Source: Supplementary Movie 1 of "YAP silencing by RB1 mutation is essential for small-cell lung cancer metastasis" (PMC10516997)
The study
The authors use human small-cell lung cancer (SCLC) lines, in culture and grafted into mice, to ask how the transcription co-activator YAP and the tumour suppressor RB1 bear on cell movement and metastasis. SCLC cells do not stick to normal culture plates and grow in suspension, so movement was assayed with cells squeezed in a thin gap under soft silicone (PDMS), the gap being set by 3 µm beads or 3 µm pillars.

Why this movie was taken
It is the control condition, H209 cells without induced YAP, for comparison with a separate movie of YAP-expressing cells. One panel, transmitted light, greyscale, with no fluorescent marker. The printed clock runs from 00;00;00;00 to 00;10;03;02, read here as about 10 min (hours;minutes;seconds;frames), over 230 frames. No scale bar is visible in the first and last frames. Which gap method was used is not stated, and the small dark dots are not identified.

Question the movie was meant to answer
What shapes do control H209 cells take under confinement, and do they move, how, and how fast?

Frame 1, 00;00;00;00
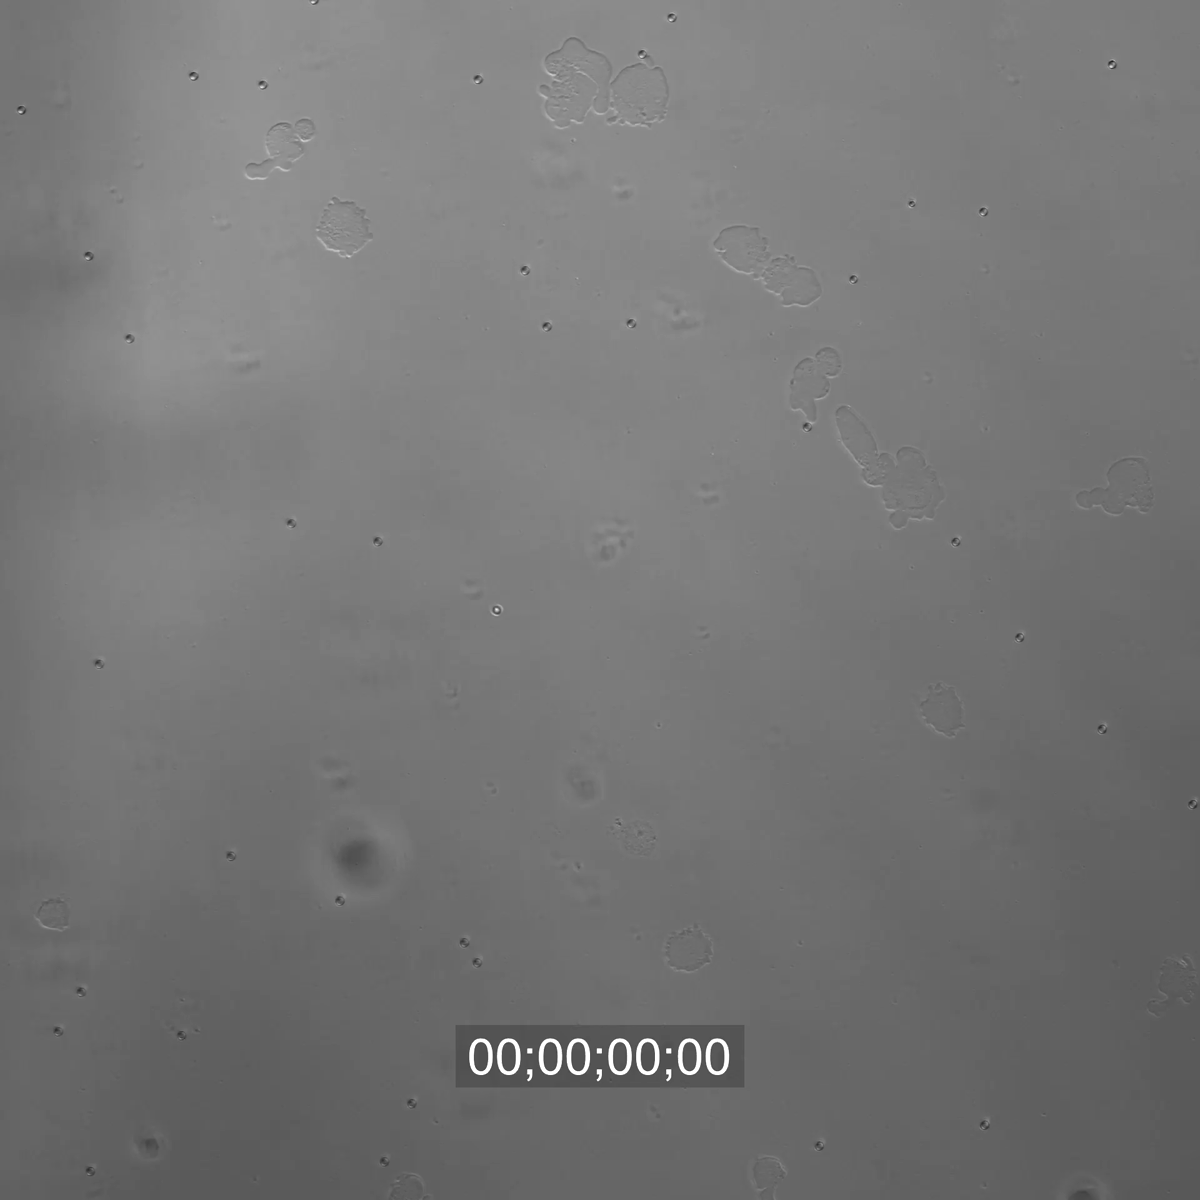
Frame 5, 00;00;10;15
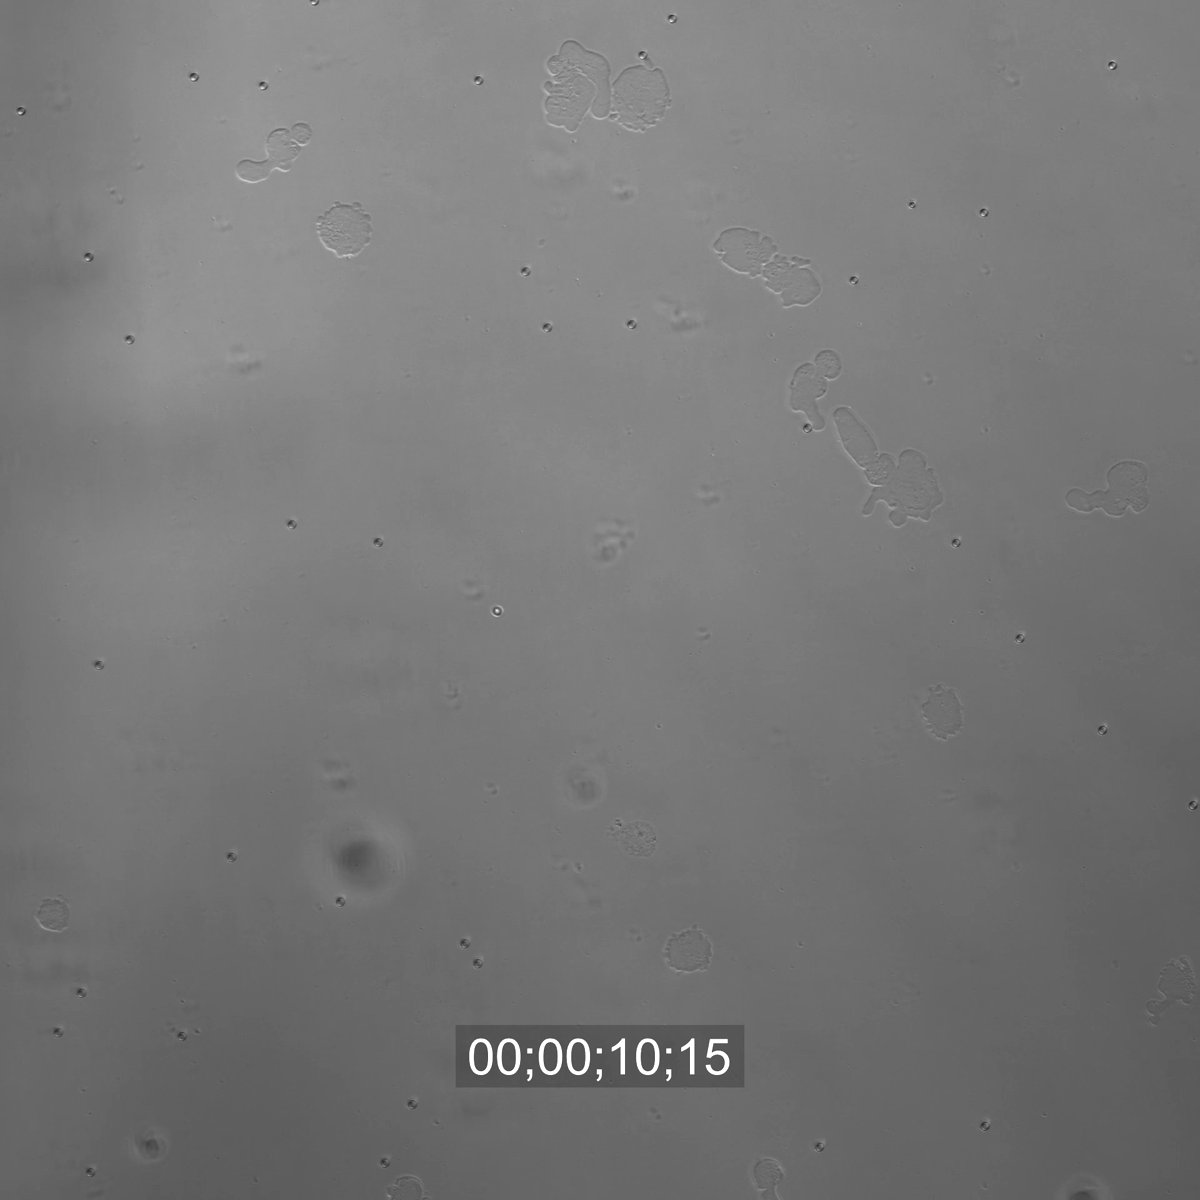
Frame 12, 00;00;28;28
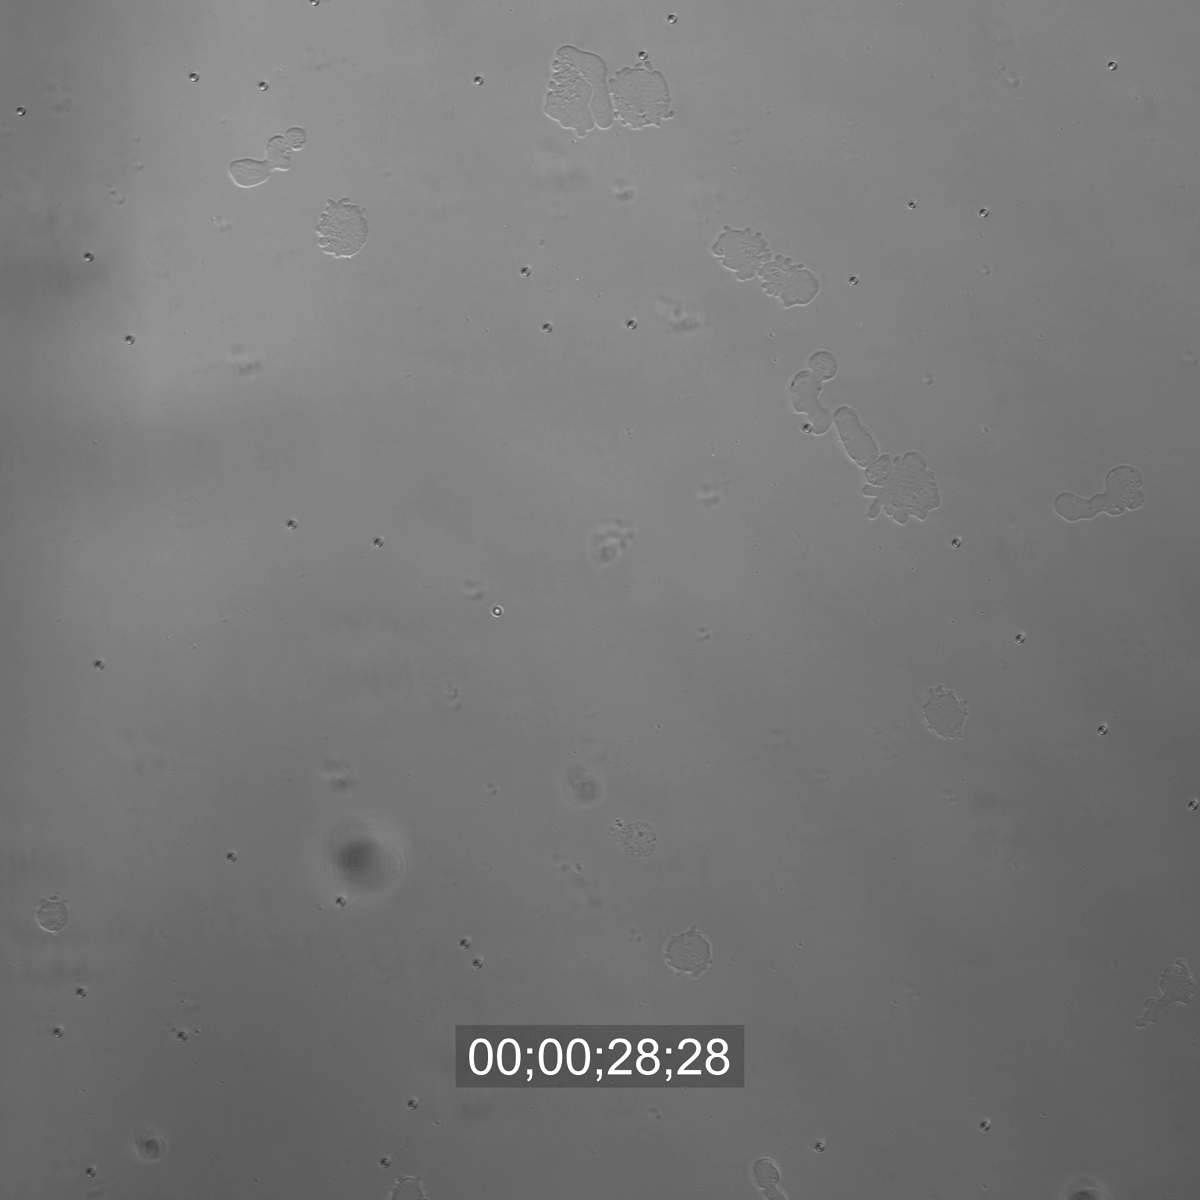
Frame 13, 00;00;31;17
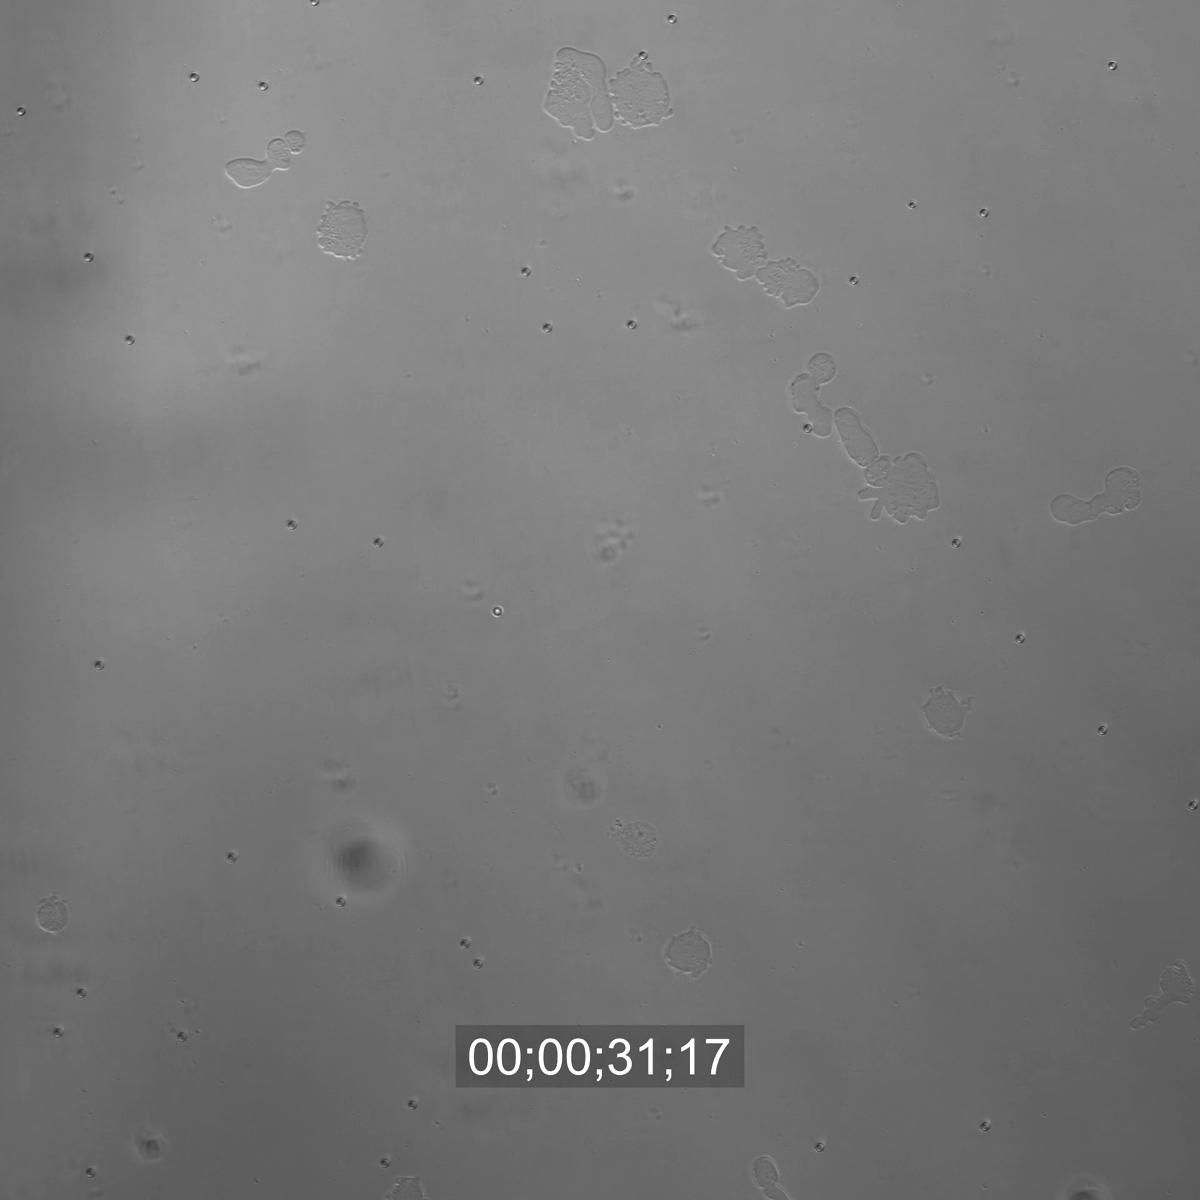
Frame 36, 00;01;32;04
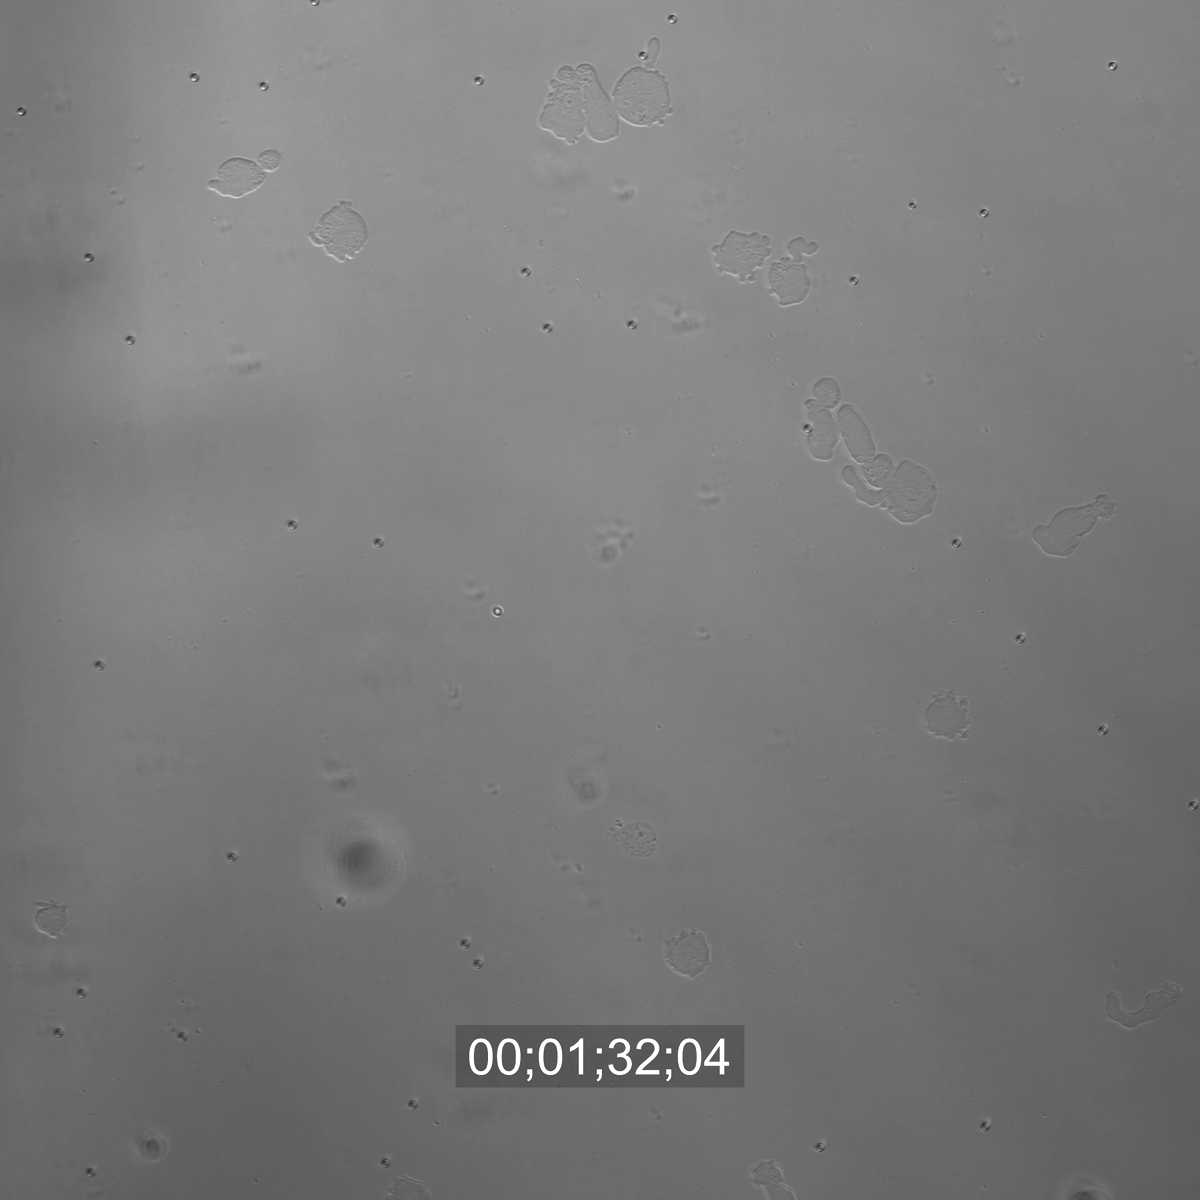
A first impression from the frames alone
Blebbing cells without a lasting front creep the same way, and those on the left creep further. Seen: the left-edge cell and the roundish cell near the upper-left migrator end roughly 12-15 µm down and left of their starts (if the dots are 3 µm beads). The cell near the clock moves about 7 µm, the top round cell about 5 µm, and the isolated cell at right almost nothing, while the dots barely move. The left-edge cell's creep looks smooth through bleb growth and loss and slows after about 7:10. The notes raise a shared direction but not this left-to-right gradient. Inference: slow fluid flow, roof movement or a gap slope could carry weakly attached cells. If so, part of the migrators' speed is passive. A real cue is also possible.

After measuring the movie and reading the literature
Round blebbing cells creep one way, unevenly
In one control movie, three of five round, bubbling lung-cancer cells crept about 6 to 14 micrometres down and left in ten minutes, roughly the way most of the fast cells went, but a left-to-right gradient is not established and the movie cannot tell carried cells from crawling ones.

The question is whether cells that bleb without keeping a front are carried by their chamber, making part of the migrators' speed passive. The decisive tests (free tracers, inert cells, chamber rotation, a second control field) cannot be run on this material, so cause stays open.

What is seen: three of five non-polarised cells creep. After bead drift was removed, the left-edge cell moved 38 px, the upper-left round cell 48, the cell by the clock 21, the top cell 7 and the right cell about 1, or roughly 11, 14, 6, 2 and 0.4 µm if the dots are 3 µm beads. The four that moved went down and left; counting all five, the shared heading is not significant (p=0.098). Six of six migrating groups, measured by hand, went down, and five also left (p=0.006), tested after the fact.

The left-to-right gradient is not established. Distance falls with x (r=-0.84), but with five cells the exact p is 0.09, or 0.33 with the axis free. Migrators show no such fall: 219 and 241 px at right against 270 at left.

Evidence on a common carrier is mixed. Against it, out-of-focus marks shift with the beads, a dead-looking cell near the clock cell stays put though it may be stuck, and the right cell is still. The left-edge cell stops at about 7:20 while the upper-left cell speeds up, and their vertical steps are opposed (r=-0.58), but their horizontal steps agree (r=+0.38). The clock cell moves when its bleb points along its path and slows three- to five-fold otherwise, with either tracker. That is one of three creepers. The other two ignore their blebs, which suits slow local flow or motility not visible as blebs.

In the YAP movie, 14 isolated blebbers crept a median 16 px with no shared heading or gradient. Creep of blebbers is thus not special to this movie, but that is a different genotype and perhaps a different chamber.

The paper plots mean speed and amoeboid fraction, and I found no mention of shared direction, drift correction or tracers. The closest opened result is frictiotaxis, in which confined non-adhesive blebbing cells follow friction gradients and fluorospheres exclude flow.

I conclude that the creep is real in three cells, the shared heading is likely but small in number, the gradient is unproven, and passive transport is neither shown nor excluded. If the creep were all passive, and migrators were carried no faster than these cells, it would account for at most about 1.4 µm/min.

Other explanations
(1) Slow local flow at left, or flow with cell-specific friction (about 30%). For: L and U ignore their blebs; shared direction; L-U x correlation +0.38. Against: opposed y timing; R and T nearly still; C follows its bleb; D still, though D may be stuck; migrators at right travel 219-241 px against 270 at left (hand) and the right one reverses in x. Not excluded, no tracer. (2) Chance agreement of a few independent creepers (about 24%). For: n=5; p=0.098 with all five; S4 creepers show similar pixel distances with no agreement. Against: 6 of 6 migrator groups go down. (3) Roof or stage movement (about 3%): out-of-focus marks move with the beads by 1-2 px and not after frame 151; that they lie on the roof is inferred. (4) Tracking or display artefact (about 3%): two trackers agree for 4 of 5 cells and tracks cross the contrast jump at frame 127 smoothly.

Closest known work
Nearest opened: PMC12019219 (passages), frictiotaxis: non-adhesive confined blebbing Walker cells move along stiffness or friction gradients, with fluorospheres used to exclude pressure-driven flow. Same: confined blebbing cells with shared direction, and the control missing here. Differs: imposed gradient, channels. Left as new: only that front-less SCLC blebbers creep the way their migrating neighbours do, in one field. PMC9763939 (passages): tracking nuclei of non-migratory, protrusive cells inflates track length and speed; jitter, not shared net drift. PMC4522647 (passages): confined round cells with small blebs and no leader bleb, fewer migrating. PMC4328143 (passages): non-motile blebbing progenitors in confinement. No shared creep in the passages read. PMC13364714 and PMC8253594: abstracts only, leader-bleb migration.

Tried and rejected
Low-threshold segmentation failed and one run returned nothing; replaced by Otsu edge masks and circle fits. L's first-frame mask and T's masks before frame 112 were dropped. Automatic migrator tracking lost two of three cells, so migrators are hand-measured. Gradient against y, radius or a free axis: no support. Bleb-following in U and L: none. Literature search for passive drift of confined cells: nothing relevant. Two round cells at the bottom edge were not tracked because they are cut by the frame.

